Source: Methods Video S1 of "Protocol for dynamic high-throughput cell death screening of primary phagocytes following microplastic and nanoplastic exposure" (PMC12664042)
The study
The authors isolate neutrophils and monocytes from the blood of healthy human donors, mix them with plastic or silica particles of several sizes and doses, and follow the cells by time-lapse imaging in an Incucyte S3.

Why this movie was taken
It shows neutrophils with 10 µm polystyrene (PS) particles pre-coated in human serum. Four panels: no-particle control (top left), 1 µg/mL (top right), 10 µg/mL (bottom left), 100 µg/mL (bottom right). All wells contain f-MLF, to activate the neutrophils, and about 10% human serum. Phase contrast (grey) shows cells and particles; green is AnnexinV-FITC (phosphatidylserine on dying cells); orange/red is SytoxAADvanced (DNA of cells with leaky membranes); yellow is both. 20× objective, scale bar 200 µm. The clock runs from 0 to 5 days, about one frame per hour. In the protocol, the detergent Triton X-100 is added to all wells after at least 72 h to kill remaining cells; its exact time in this movie is not stated.

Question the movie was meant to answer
How do the neutrophils look and behave over time at each particle dose, and when and where do the two stains appear?

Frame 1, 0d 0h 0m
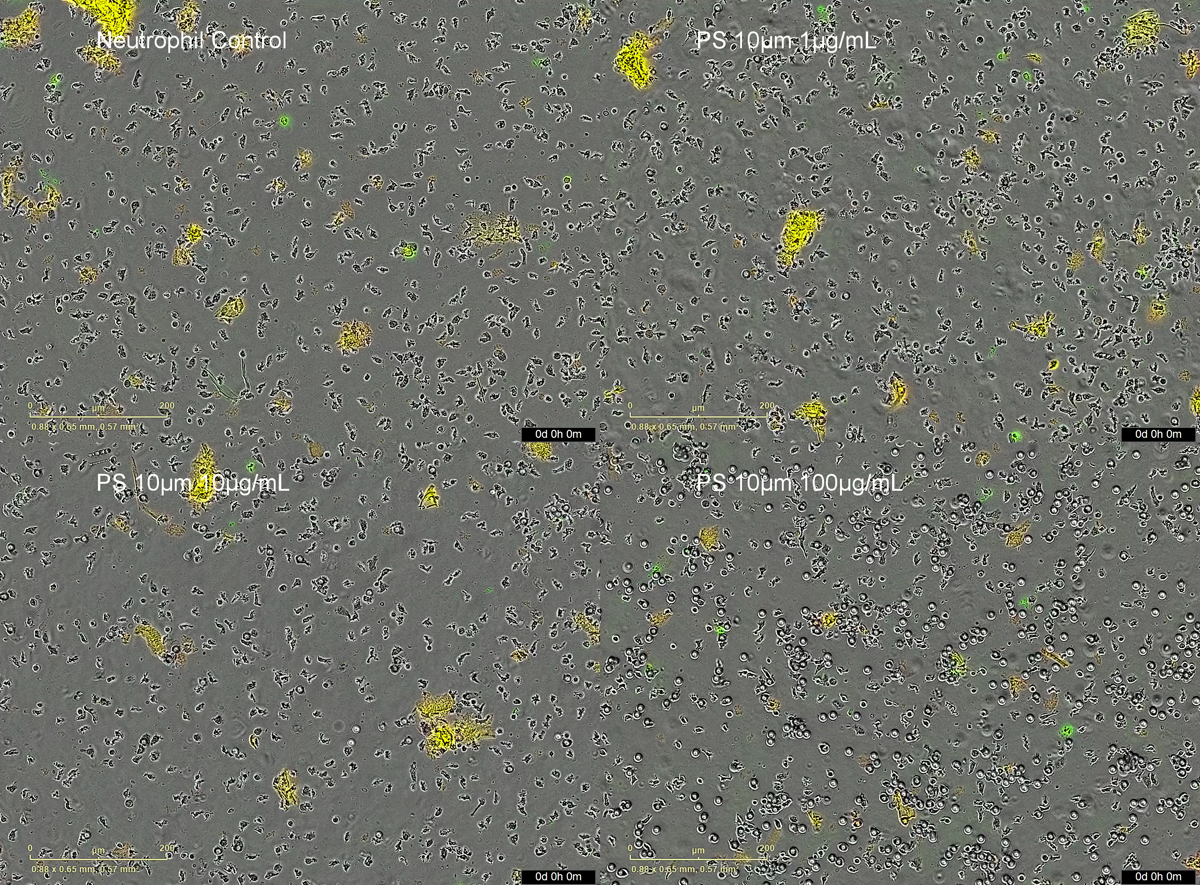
Human neutrophils are short-lived phagocytes that crawl by extending an actin-rich front, and bind and engulf targets coated with serum proteins such as complement fragments and IgG. Here f-MLF stimulates their formyl-peptide receptors, and serum-coated PS beads offer a target about as wide as the cell itself. That is close to the limit: single neutrophils are reported to engulf targets only partially above about 11 µm (PMC4466529), so a 10 µm bead may be taken up whole but leaves little spare membrane. The experiment asks whether bead dose changes neutrophil behaviour or the timing and route of death. AnnexinV alone would suggest apoptosis with an intact membrane; added Sytox means the membrane has failed, through secondary necrosis, direct lysis or NET release, which these stains alone cannot separate.

At time zero most neutrophils in all four wells exclude both stains, and many are angular or elongated, as expected of spread, polarised cells already responding to f-MLF, although one frame cannot show crawling. Scattered double-positive patches, many several cells wide, are already dead material, probably cells damaged during isolation and held together by sticky released DNA. The control has them too, so the beads did not cause them. A few cells carry AnnexinV alone. Smooth, round beads are abundant only at 100 µg/mL, where many sit beside neutrophils or in mixed clusters; contact is clear, but uptake is not yet established.

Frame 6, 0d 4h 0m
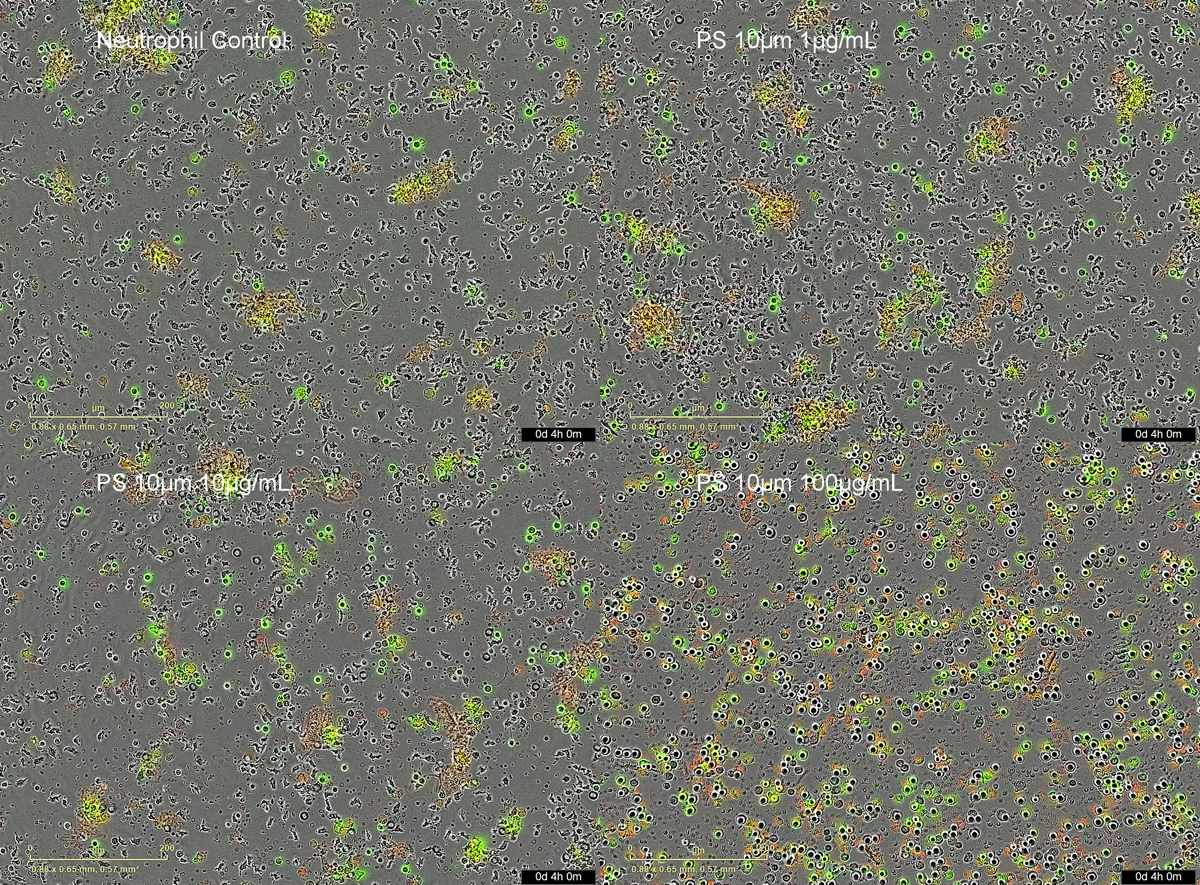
At 100 µg/mL the neutrophil population collapses within four hours, much faster than the control. At 1 h few cells keep an angular, polarised shape, yet most still exclude both stains; AnnexinV and Sytox then rise together, each covering about 4–5% of the field at 1 h, 13% at 2 h and 24% at 4 h, as stained remnants and fine debris surround the beads. Loss of shape therefore comes before loss of the membrane. Such early Sytox entry fits lytic death better than slow apoptosis. AnnexinV does not settle this, because it can reach inner-leaflet phosphatidylserine through a torn membrane. Frustrated phagocytosis of beads near the cell's size limit, with oxidant and granule release or NETs, is a plausible cause. However, cells away from beads also deteriorate, so a soluble toxicant in the bead stock cannot be excluded.

In the other wells most neutrophils still look polarised and unstained. Scattered rounded AnnexinV-only cells, also present in the control, suggest early apoptosis. Both lower bead doses respond modestly: by 2 h they hold somewhat more of these cells than the control, and stained area roughly doubles at 1 µg/mL, with 10 µg/mL catching up by 4 h, while the control rises less. Dead-cell clusters shift and change shape hourly with unstained neutrophils packed around them, perhaps swarming and pulling on them.

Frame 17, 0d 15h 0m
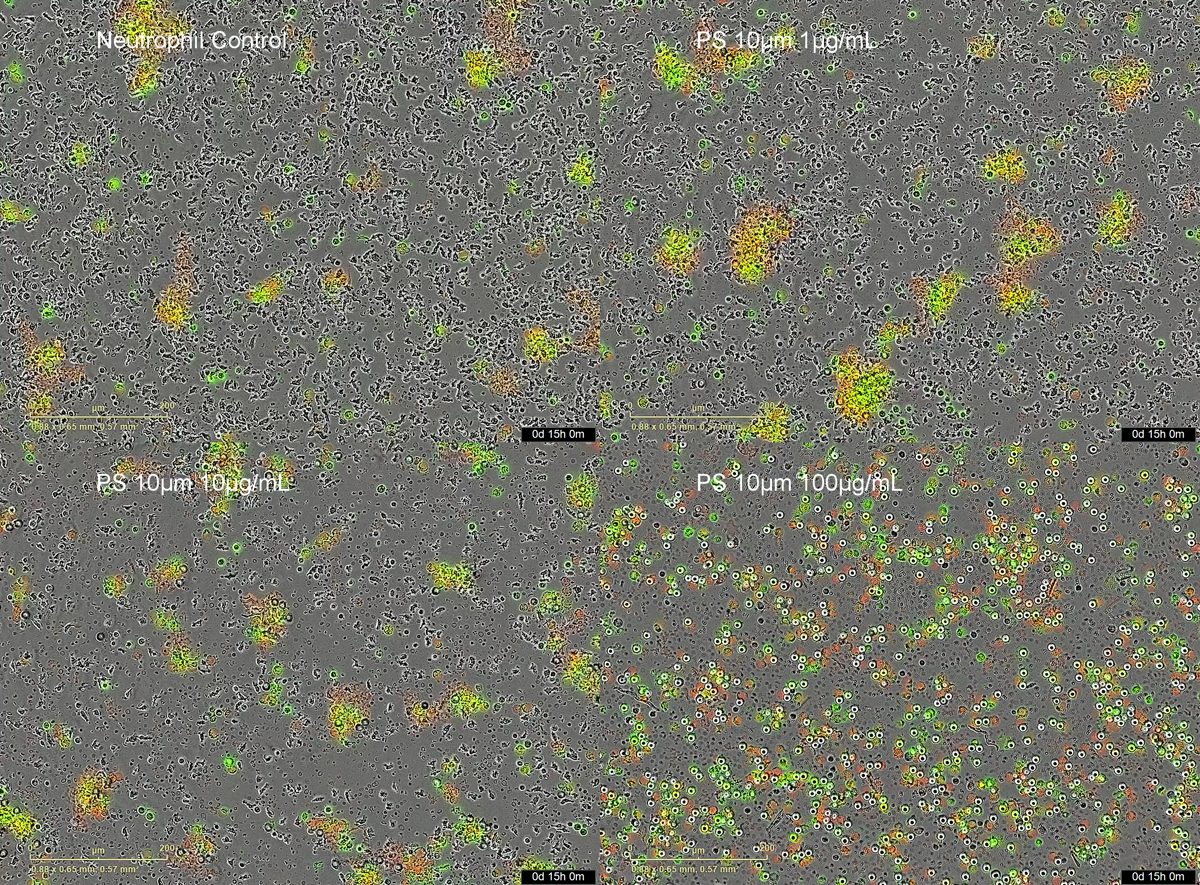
In the control and 1 µg/mL wells, living neutrophils are probably gathering up the dead. Loose double-positive patches move, meet and tighten into dense clumps, the largest at 1 µg/mL. Isolated AnnexinV-only cells become fewer in both lower bead doses but not in the control, where their number stays about the same. Those that disappear may have been swept into clumps, engulfed, or become leaky; the frames cannot say which. The unstained cells in these wells and at 10 µg/mL change place or shape so much that their pattern is unrecognisable an hour later, whereas at 100 µg/mL stained remnants and beads keep their arrangement from about 3 h. That strengthens the earlier idea that live cells pull the clusters around rather than fluid drift.

Most control neutrophils remain unstained and irregularly spread at 15 h, and they cover more of the field. Mature neutrophils do not divide, so this reflects spreading, late settling or migration into view. Serum and f-MLF may be delaying apoptosis. The 10 µg/mL well gains less of this crowding: unstained cells are sparser, with more fine debris and some beads in the clumps, suggesting a slower, partial loss. At 100 µg/mL death is essentially complete; the brief AnnexinV-rich look at 5–6 h coincides with a focus shift.

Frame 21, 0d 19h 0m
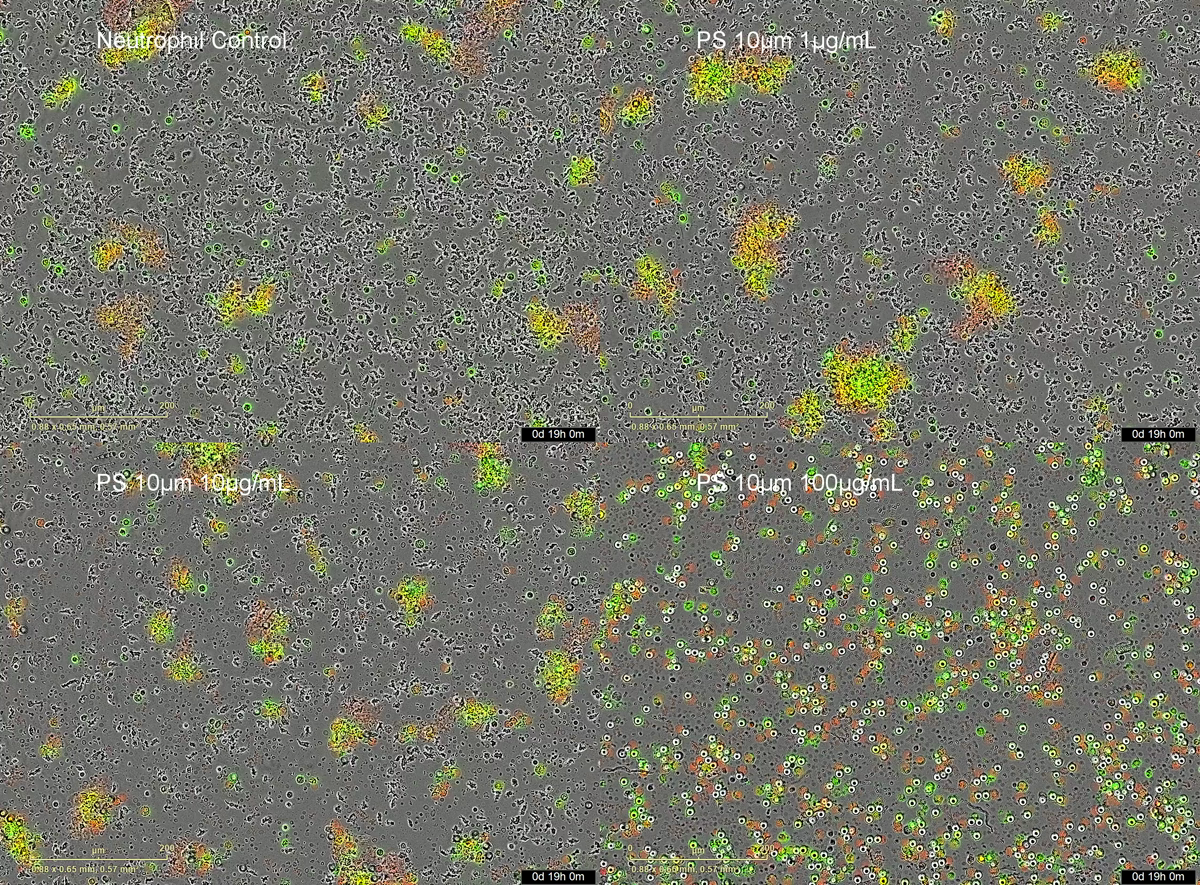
The living neutrophils are still working on their dead, and the 1 µg/mL well now shows a clump fusion directly. A double-positive clump travels tens of micrometres per hour toward the largest one, touches it by 18 h and is part of it by 19 h, while a smaller clump below also closes in. Separate moves in different directions fit pulling by attached live cells better than fluid flow, although sticky DNA could help hold the joined material together. Gathering is not one-way: control patches also stretch, split and regroup. Several carry loose, Sytox-rich, AnnexinV-poor tails, possibly drawn-out chromatin or nuclei stripped of membrane, but this does not prove NETs.

Clumps at 10 µg/mL mostly shift less, consistent with fewer live cells to move them, and the stained remains at 100 µg/mL stay essentially in place. Unstained, irregularly shaped neutrophils still dominate the control and 1 µg/mL wells, so no general wave of apoptosis has begun by 19 h.

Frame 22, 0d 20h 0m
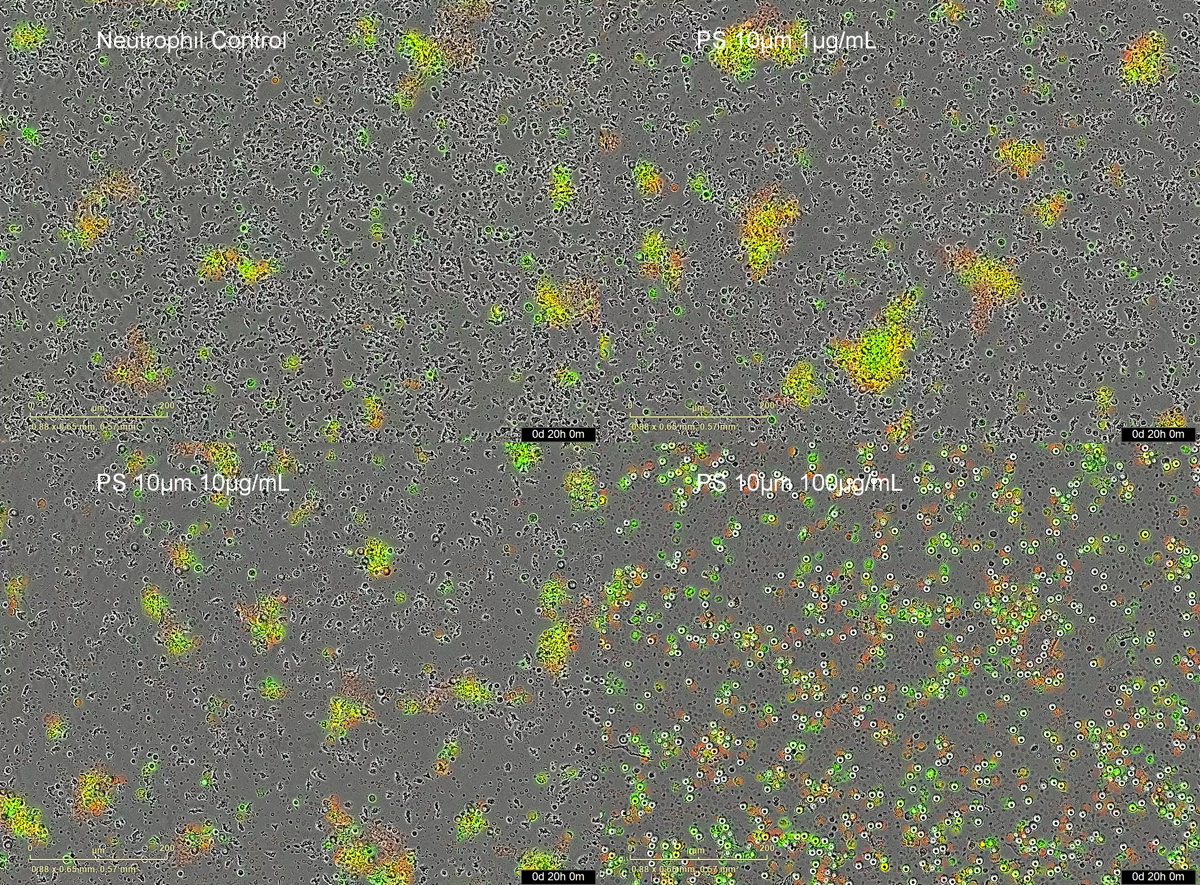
The gathering continues, and at 1 µg/mL the largest dead-cell mass takes in another neighbour. The small double-positive clump on its upper side, separate at 19 h, is now a continuous arm of it, and the compact mass has stretched into a wedge. The lower clump, described earlier as closing in, has not joined; its gap has slightly widened, so approach does not guarantee fusion. Attached neutrophils pulling in different directions would probably produce both outcomes.

Many clumps at 1 and 10 µg/mL share an upward shift, so part of it may be field offset or fluid drift; only changes relative to neighbours clearly suggest local pulling. By that test, one compact clump at 10 µg/mL travels sideways by roughly 50 µm, suggesting the sparser survivors there can still haul debris.

Control and 1 µg/mL neutrophils remain mostly unstained and irregularly spread, with no new wave of death. The dead 100 µg/mL well keeps its arrangement.

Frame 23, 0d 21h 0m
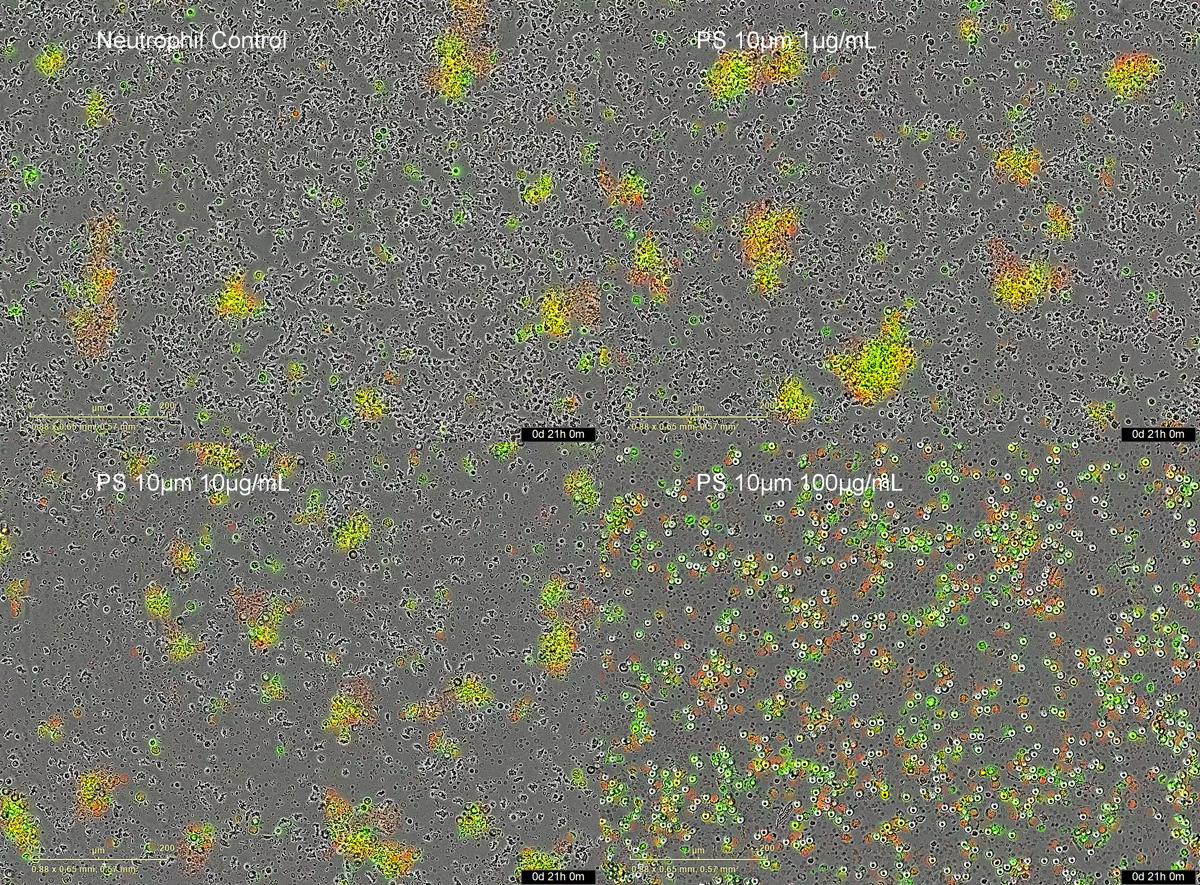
Living neutrophils in the control probably keep remodelling their dead. The double-positive clump at the left, with its Sytox-rich, AnnexinV-poor tail, now joins the loose Sytox-rich patch that lay below it, forming one long column. Nearby, a two-lobed patch draws into a single compact clump, while the right-hand clump hardly moves. Such opposing local changes fit pulling by attached cells, with sticky chromatin perhaps holding the column together.

At 1 µg/mL, the largest mass draws its upper arm part of the way in, leaving a shorter projection, and its lower neighbour remains separate. At 10 µg/mL, one compact clump moves about 50 µm past nearly stationary neighbours, so the sparse survivors probably still exert traction.

At 100 µg/mL, beads and dead remnants shift together by about 105 µm with their arrangement preserved, which fits a field offset rather than renewed motility. Elsewhere, most control and 1 µg/mL neutrophils remain unstained and irregularly spread, with no new wave of death.

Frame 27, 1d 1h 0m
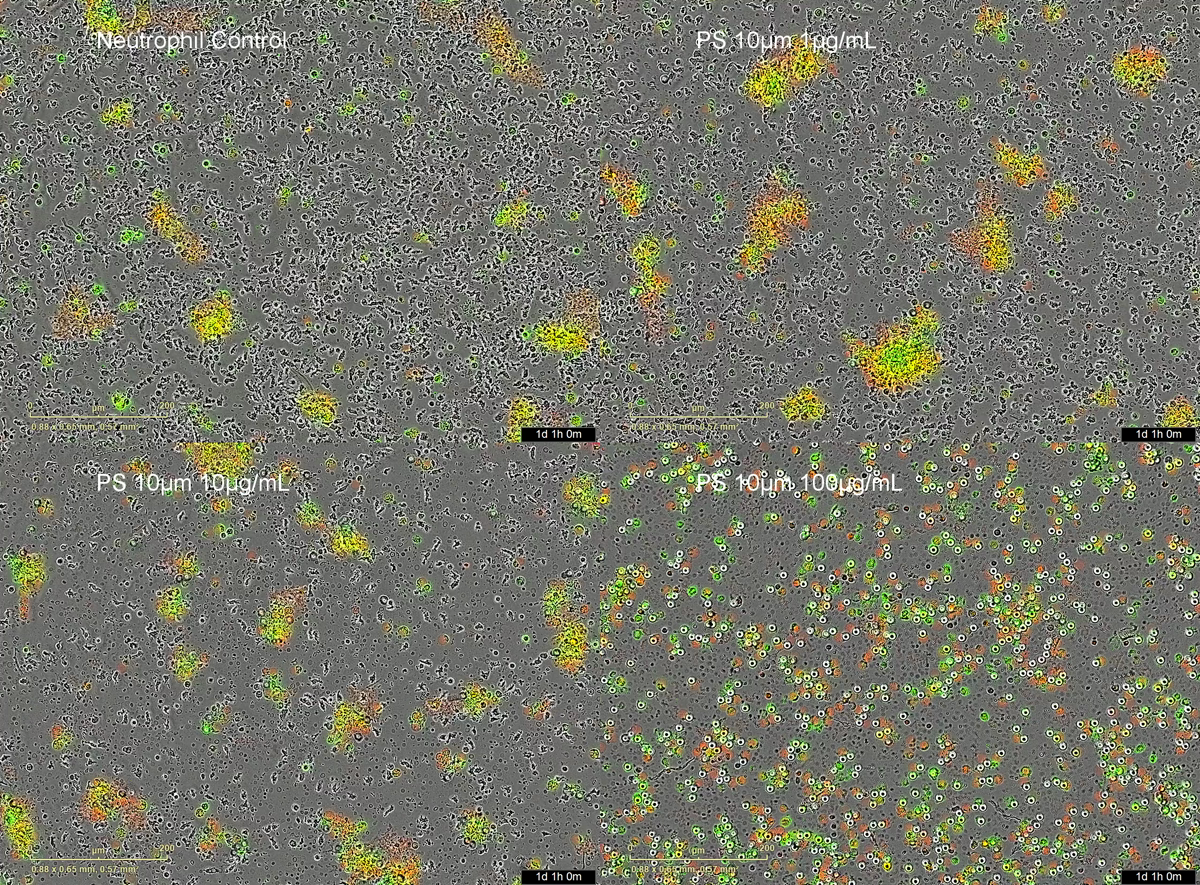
Neutrophils in the control are probably still hauling dead material about, and the long column formed by 21 h comes apart. By 22–23 h it separates again. Its AnnexinV- and Sytox-positive upper part then moves away as an elongated clump, leaving behind a loose, Sytox-rich patch with little AnnexinV. That join was therefore temporary contact rather than lasting consolidation, and any chromatin bridging the two parts was too weak to resist the pull. The neighbouring clump rounds into a compact body.

At 1 µg/mL, the largest mass keeps its AnnexinV-rich core while its edges are reshaped, and its lower neighbour stays separate after four more hours. Near the left edge, another clump lengthens and trails a Sytox-rich tail. At 10 µg/mL, one loose patch tightens, but most clumps move little.

The 100 µg/mL remains jump by about 100 µm and back between frames without rearranging, which supports field offset. Most unstained neutrophils in the control and 1 µg/mL wells remain irregularly spread at 25 h, with no death wave.

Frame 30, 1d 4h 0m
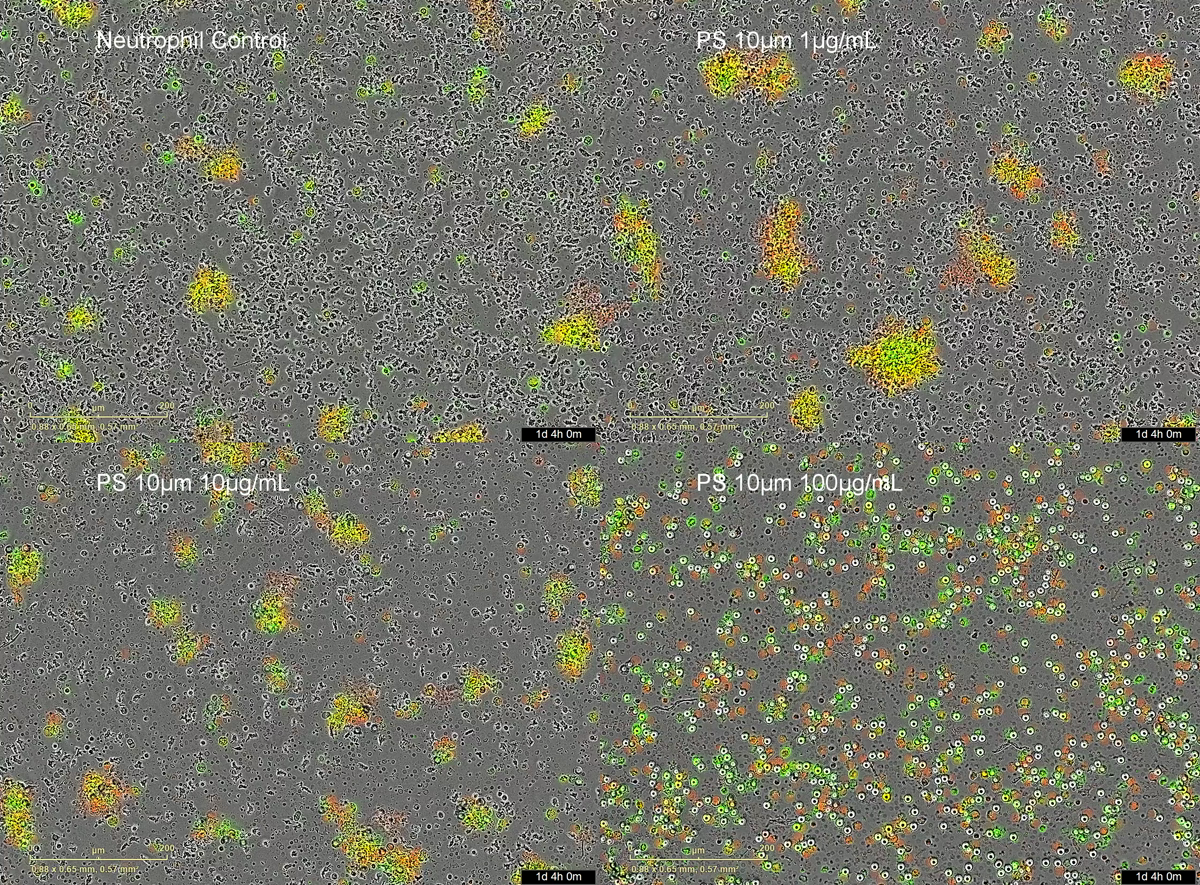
Living neutrophils, probably the crawling, unstained majority, keep hauling and repacking dead material, most vigorously in the control. Its elongated double-positive clump travels roughly 100 µm in three hours and draws into a compact body trailing a Sytox-rich fringe. Another clump climbs well over 100 µm, one near the lower edge dips partly out of view at 26 h and is back by 27 h, and the compact clump between them barely moves. Such divergent paths, including a reversal, in one well strengthen local traction over fluid drift.

At 1 µg/mL, two clumps near the left edge join between 27 and 28 h into one elongated body. The lower one has by then shed most of its Sytox-rich, AnnexinV-poor tail, suggesting that this loose, probably chromatin-rich material is weakly attached. The largest mass pulls in its upper arm, but its lower neighbour still has not joined.

Clumps at 10 µg/mL change slowly, with one pair separating while another closes in. The 100 µg/mL remains shift only as a block. No new wave of death appears in the control or 1 µg/mL wells by 28 h.

